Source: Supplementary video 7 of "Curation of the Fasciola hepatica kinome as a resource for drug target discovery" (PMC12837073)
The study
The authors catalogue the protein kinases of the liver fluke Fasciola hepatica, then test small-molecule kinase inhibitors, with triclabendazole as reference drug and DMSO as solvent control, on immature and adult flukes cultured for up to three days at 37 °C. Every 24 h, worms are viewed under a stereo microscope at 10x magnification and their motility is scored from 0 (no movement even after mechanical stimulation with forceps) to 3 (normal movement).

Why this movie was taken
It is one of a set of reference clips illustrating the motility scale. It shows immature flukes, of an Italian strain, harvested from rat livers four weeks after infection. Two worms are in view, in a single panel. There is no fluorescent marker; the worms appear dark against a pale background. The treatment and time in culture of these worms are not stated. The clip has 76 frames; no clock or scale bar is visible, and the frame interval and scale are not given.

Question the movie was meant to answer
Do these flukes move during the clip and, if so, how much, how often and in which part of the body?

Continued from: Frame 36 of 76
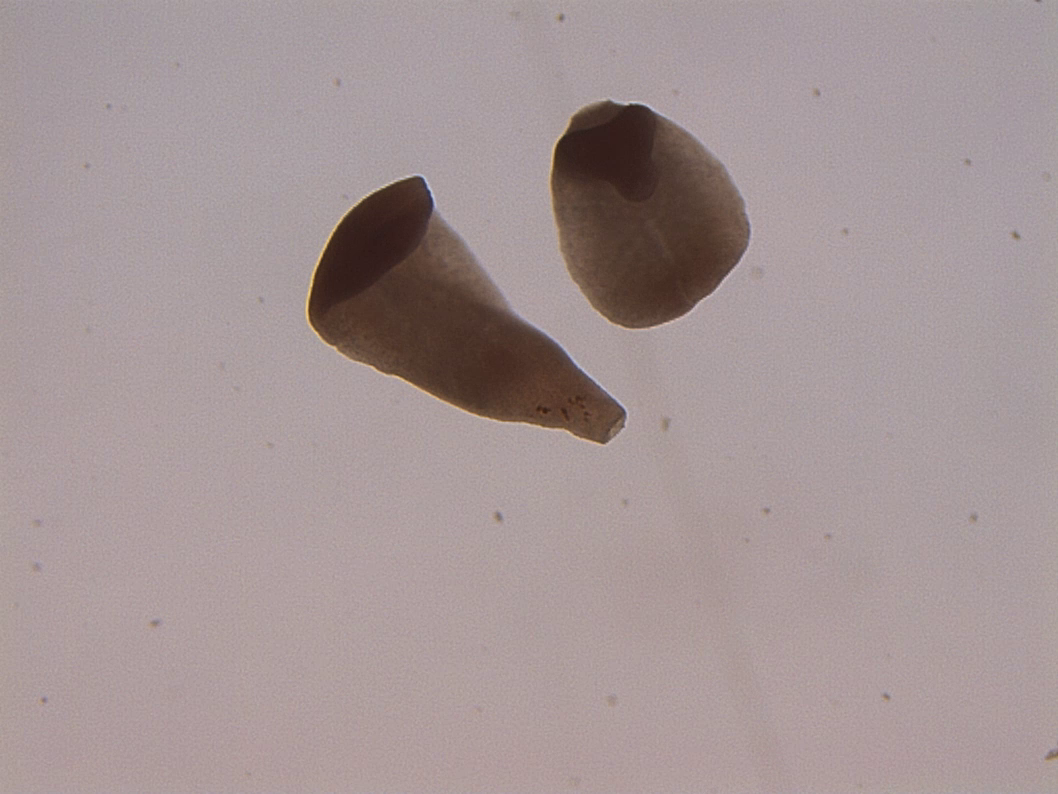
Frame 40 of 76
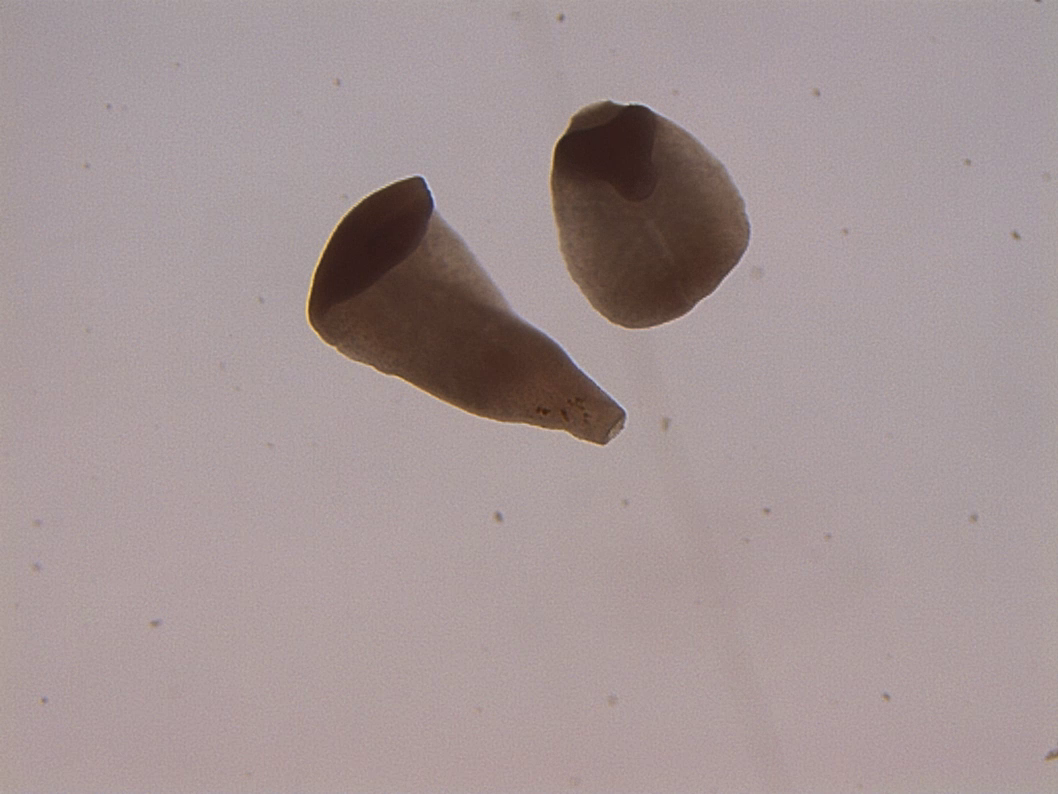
The elongated fluke straightens its anterior cone. Most of the lean toward the rounded worm is lost over these four frames, the specks moving back with the wall, and the tip recovers the small amount by which it had been drawn in. This looks like relaxation of the flank that had contracted, or contraction of the opposite one; the outline alone cannot say which.

The rounded fluke's presumed anterior cone is quieter. Its flap keeps nearly the same reach and drifts only slightly back from its lean away from the elongated worm, as a muscle at rest between contractions would allow.

One worm is therefore moving while the other is nearly still, so the two do not share a common rhythm. Neither trunk shortens, lengthens or travels.

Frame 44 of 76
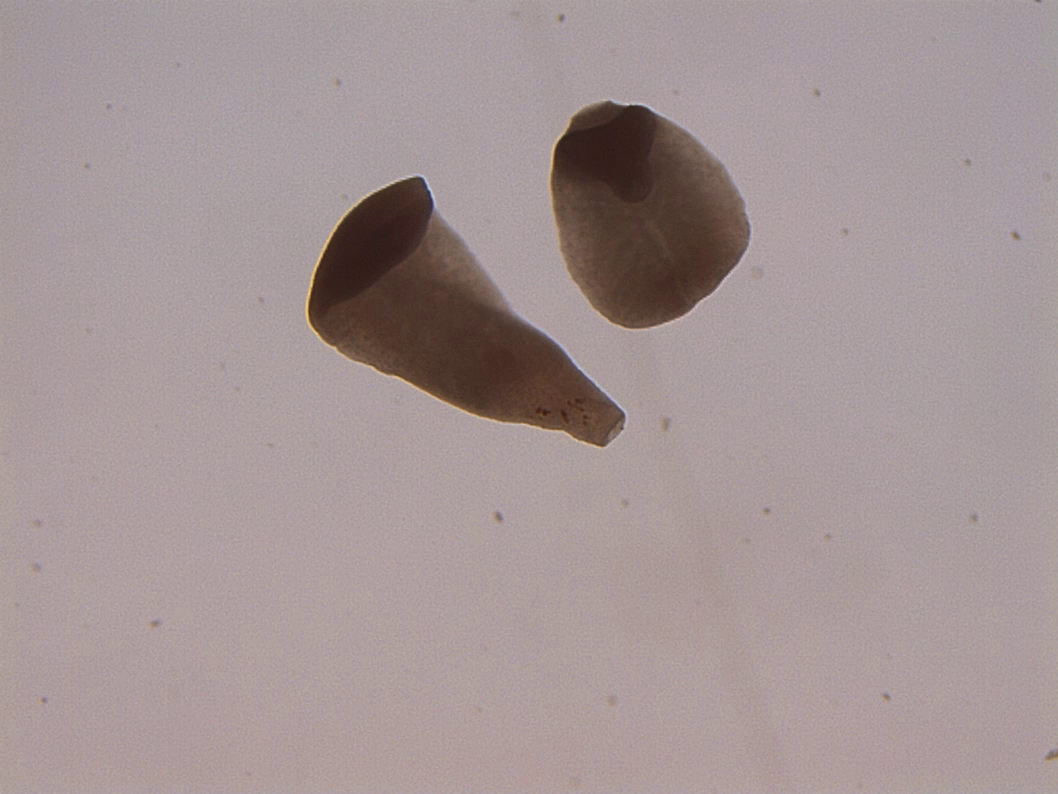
The elongated fluke carries its anterior cone through the straight position and over to the other side. By frame 44 it leans slightly away from the rounded worm, its tip a little further out than at frame 40. Passing beyond the starting line suggests that the opposite flank now pulls, although elastic recoil could contribute. The smoother outline of the pale cup does not by itself show sucker muscle working.

The rounded fluke starts a second stroke of its presumed anterior cone. From about frame 42 the flap tip swings toward the elongated worm and slides slightly further over the trunk, again with the crest of its fold drawn in, so the movement resembles the first stroke but is smaller.

Both worms thus repeat small anterior movements while their trunks remain still. That is weak motility, and paralysis of the whole body or death no longer fits either worm.

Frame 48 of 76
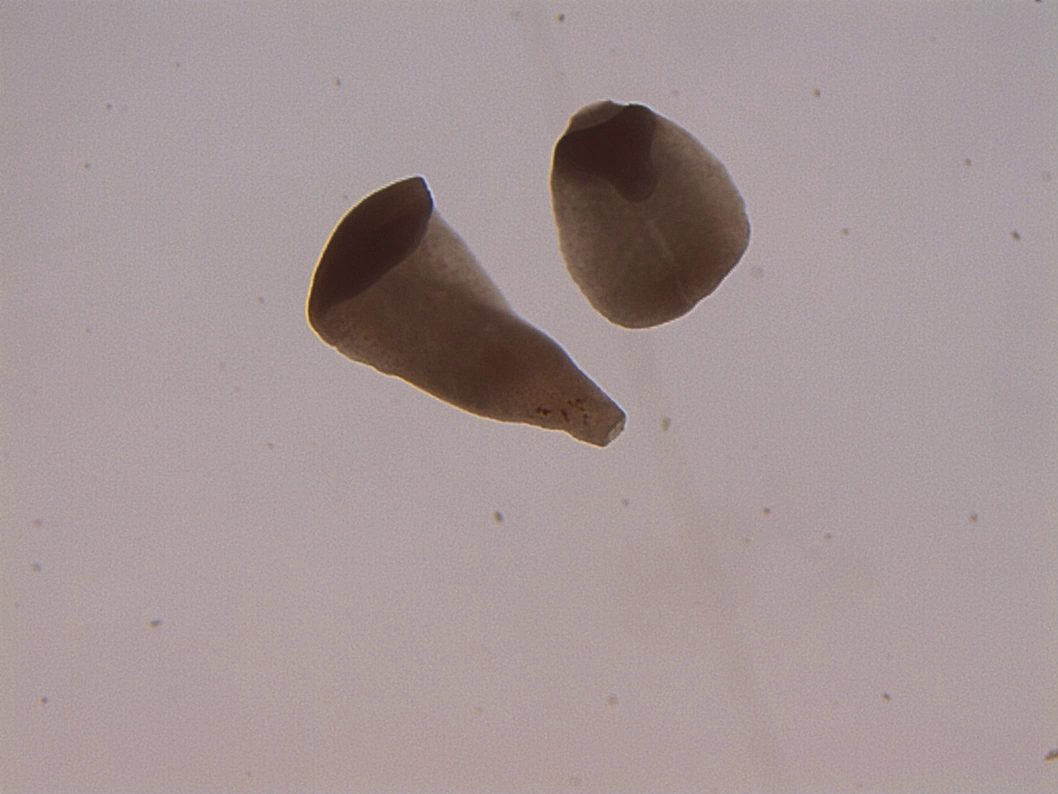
The rounded fluke ends its second, brief stroke and swings its presumed anterior cone back. The flap tip turns from frame 46 and moves away from the elongated worm, and by frame 48 it has returned to its starting line. Both sides of the flap move the same way, so the cone is swaying, not simply broadening. Its reach over the trunk drops a little and the crest of the fold moves out. The hind margin and midline streak stay fixed.

The elongated fluke's presumed oral sucker edges forward slightly, and its cone, which leaned furthest away from the rounded worm at about frames 45 and 46, is beginning to straighten. Circular muscle narrowing the cone could push the tip out, but no narrowing is clear, so relaxation of longitudinal muscle is at least as likely.

Activity remains local and feeble in both worms, and neither trunk is recruited.

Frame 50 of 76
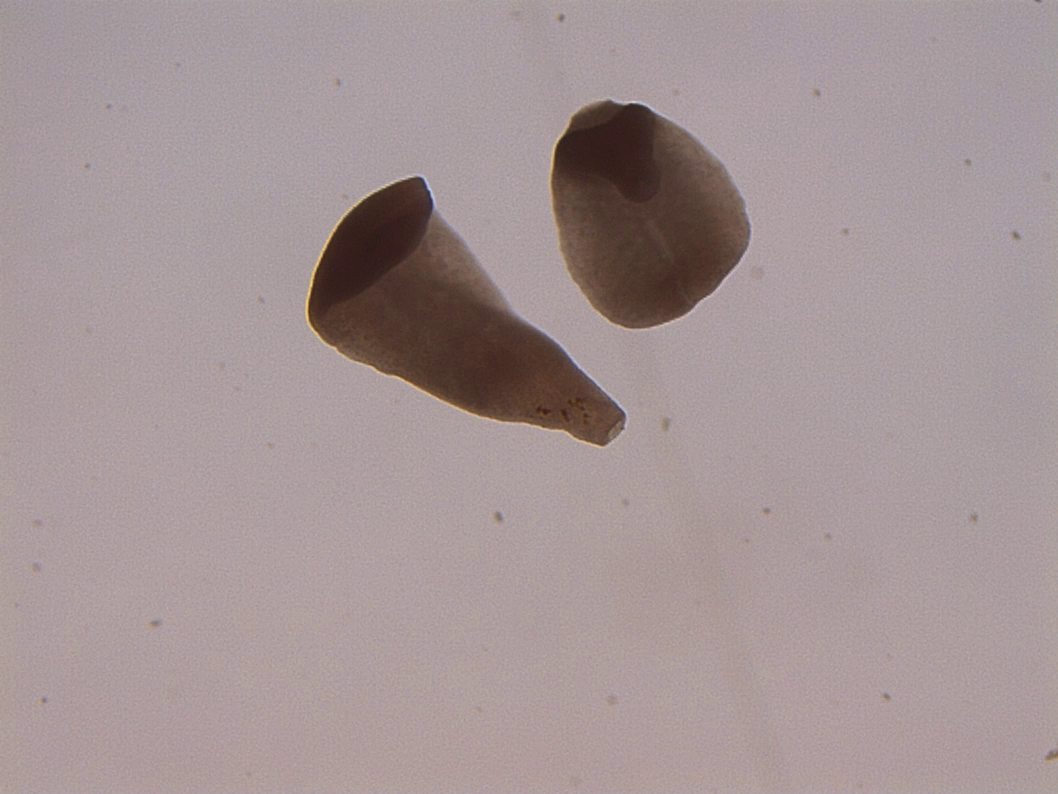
The rounded fluke continues to swing its presumed anterior cone away from the elongated worm. The tip, back on its starting line at frame 48, has now passed well beyond it, and the flap's far side bulges into the shallow notch between the fold and its tip. The near side moves across by a similar amount, so the whole cone is swaying sideways and hardly changes its reach over the trunk. The sway takes it about a sixth of the flap's width from where it lay in the brief stroke a few frames ago.

A swing first one way and then the other needs muscle on both flanks of the cone, or one flank working against elastic tissue. The trunk margin and midline streak hold still, so no wave spreads backwards.

The elongated fluke's cone straightens out of its lean away from the rounded worm, and its tip slips back slightly from its furthest forward position. Its broad curled half does not move.

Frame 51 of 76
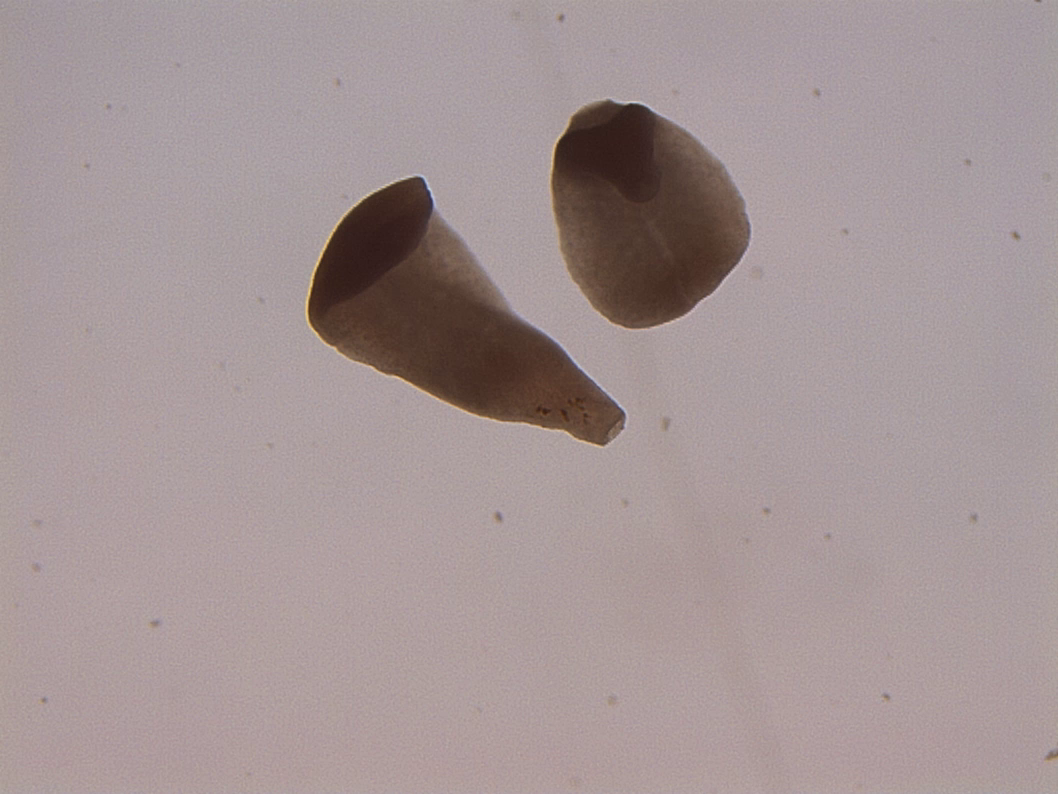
Neither fluke moves much across this single-frame step. The rounded worm's presumed anterior cone stays swung away from the elongated worm, and the tip shifts at most a trace further in the same direction. The flap's paler tip and the clearer midline streak come with texture redrawn across both worms and the empty medium, so they say nothing about muscle or the excretory canal. The position of the flap does not share in that redrawing: it was reached over several frames before this one and is kept.

The elongated worm's cone is close to straight and its tip is settling back from its small forward shift, with the specks in place. Both worms appear to be between strokes, and the trunks remain still.

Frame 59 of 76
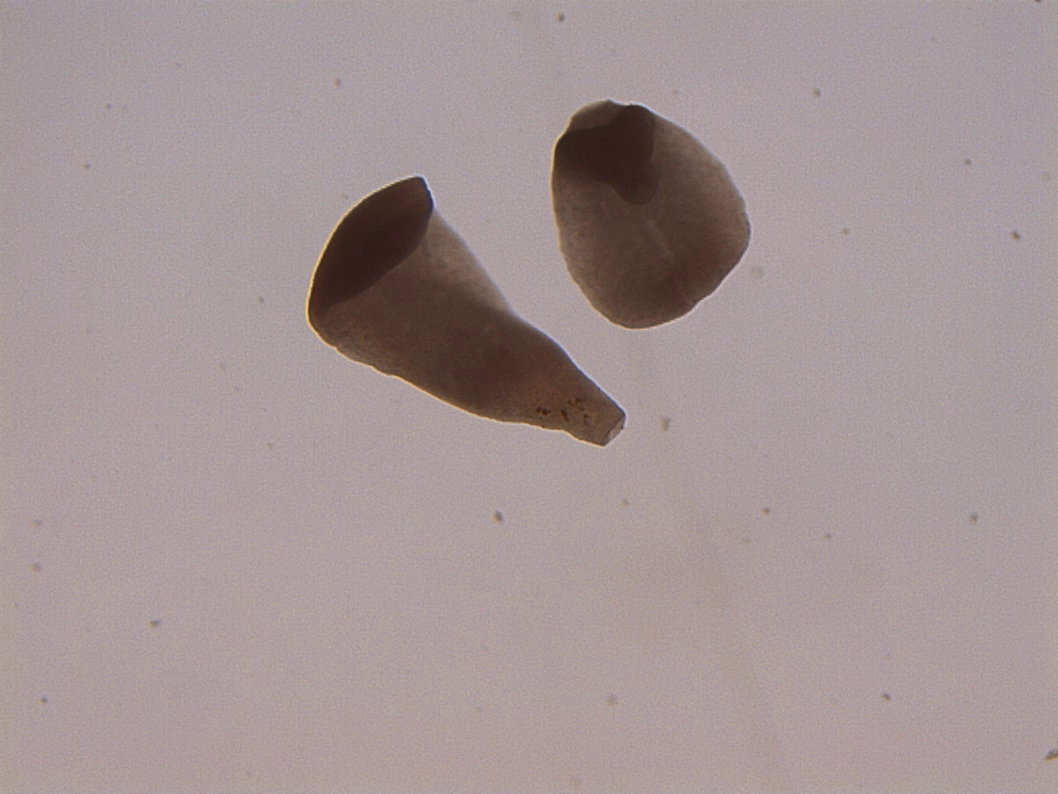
The rounded fluke extends its presumed anterior cone over the trunk for a third time. The flap tip advances gradually through these eight frames until it has gained nearly as much reach as in the first stroke, about an eighth of its own width beyond its starting place. It stays swung away from the elongated worm until about frame 56, then begins to come back, which is why the notch on its far side shows more clearly by frames 58 and 59. The crest of the fold is drawn in again.

This stroke is slower than the second and starts from the opposite side, so the cone does not simply repeat one fixed movement.

The elongated fluke is almost still. Its cone stays near its straight position and its specks and curl hold, as in a pause between contractions. No wave enters either trunk.

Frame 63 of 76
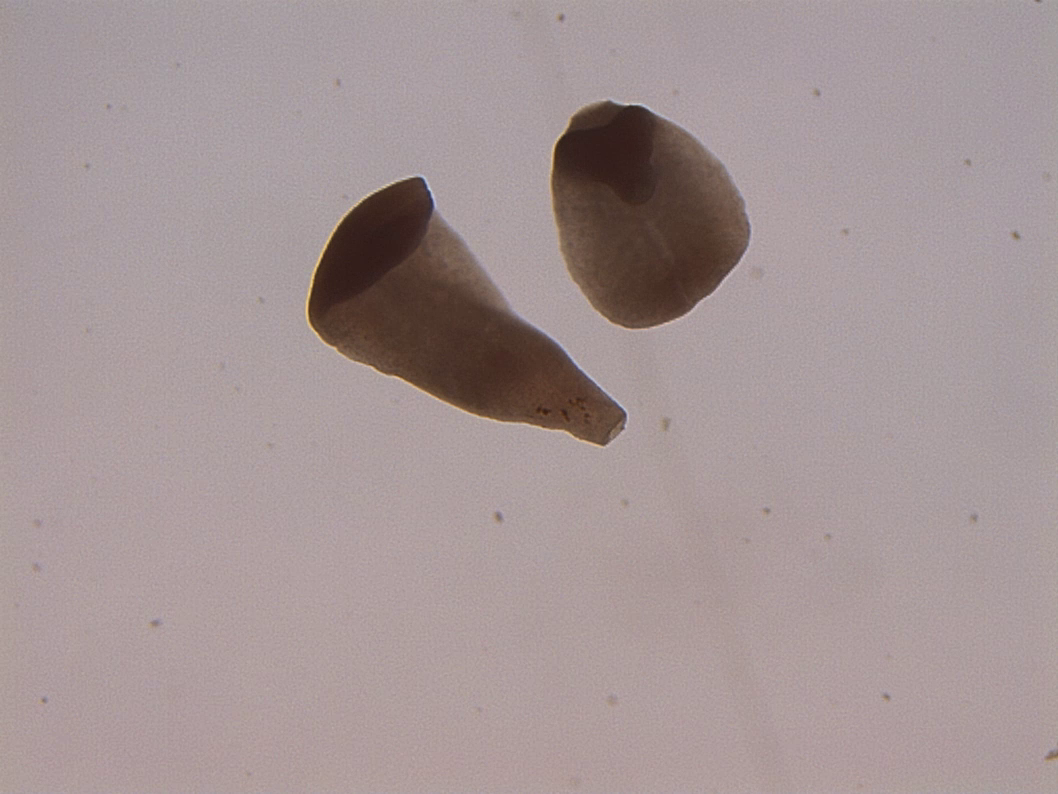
The rounded fluke carries its third stroke close to its furthest point. The flap tip advances a little more over the trunk, nearly to the reach of the first stroke, and continues to swing back toward the elongated worm, past its starting line. The notch beside the tip softens as the flap's outline slides across it. The crest of the fold stays drawn in while the hind margin and midline streak do not move, so the bend at the base of the presumed anterior cone is tightened without any help from the trunk.

The elongated fluke becomes active again. Its cone leans slightly toward the rounded worm, with the specks carried along, and the rim of its presumed oral sucker edges forward. The cup looks narrower, but this is too fine to separate sucker closure from a slight tilt of the tip.

Both worms are moving weakly at the anterior end, each in its own time.

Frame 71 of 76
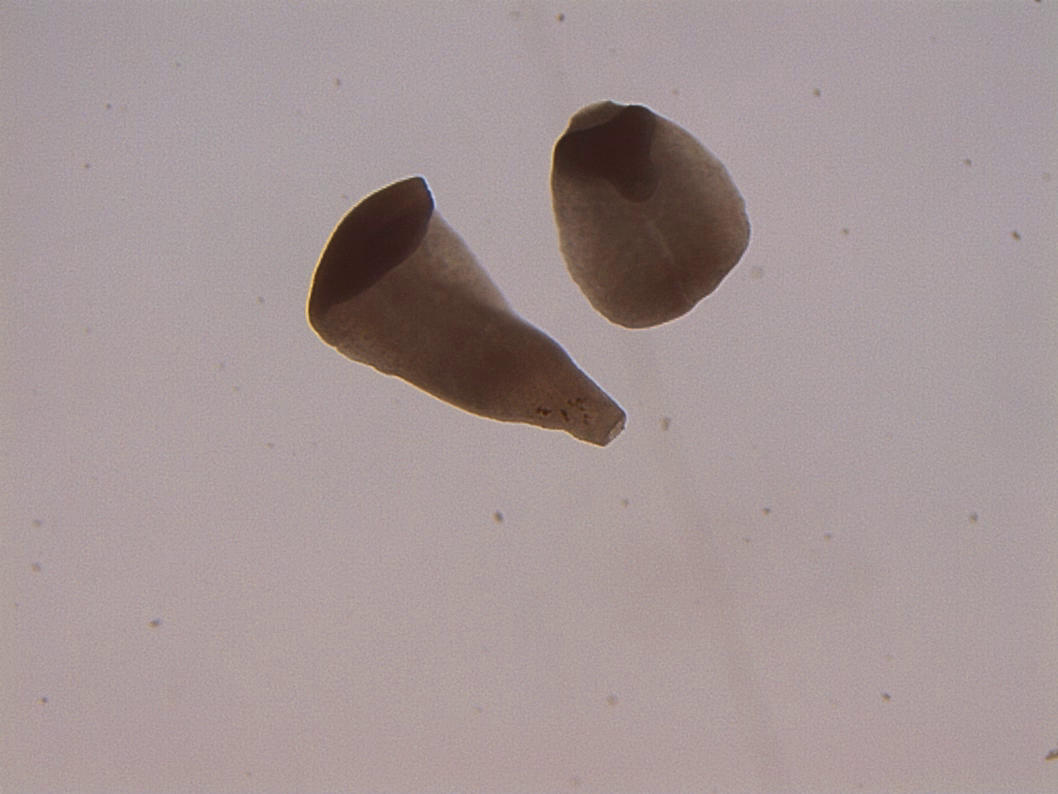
The rounded fluke ends its third stroke. Its flap holds nearly full reach until about frame 68, swinging further toward the elongated worm, and then withdraws quickly while swinging away, so that by frame 71 little of the gain is left. The slow advance took more than ten frames and the withdrawal about four. A pull by longitudinal muscle, or sudden release of the bend, would make the return faster than the extension. The crest of the fold moves only part of the way back out, so some tightening of the bend remains.

The elongated fluke's presumed oral sucker edges further forward, furthest at about frames 68 and 69, then starts back. Its cone returns to its straight line and the specks go with it. The advance is under one per cent of body length and involves no visible narrowing.

The two trunks keep their shape, with no shortening or lengthening wave. Spontaneous motility is present in both worms and very weak.

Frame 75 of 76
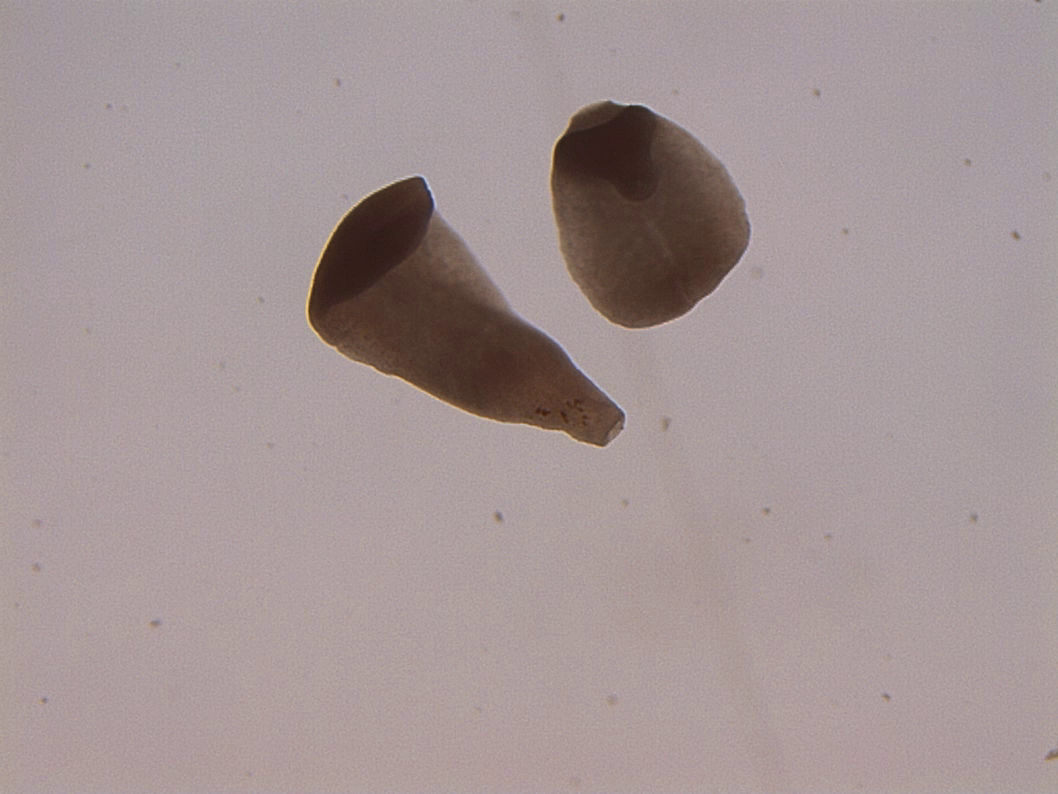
The elongated fluke bends its anterior cone away from the rounded worm. The lean grows over these last frames, both edges and the specks shifting together, and the presumed oral sucker gives up the last of its forward shift. This is the opposite direction to its main bend around frame 34, so both flanks of the cone can be drawn aside, whether by muscle on each side or by muscle against elastic recoil. The broad curled half stays where it is.

The rounded fluke's presumed anterior cone has finished withdrawing by about frame 72 and now rests. Its tip looks rounded again because less of it overlaps the trunk, and it lies slightly away from the elongated worm.

Slight, intermittent movement at one end, with still trunks, fits the low end of the scale but not its bottom, since a score of 0 requires no movement at all. Why the trunks are silent, whether through drug action, injury or rest, cannot be seen.

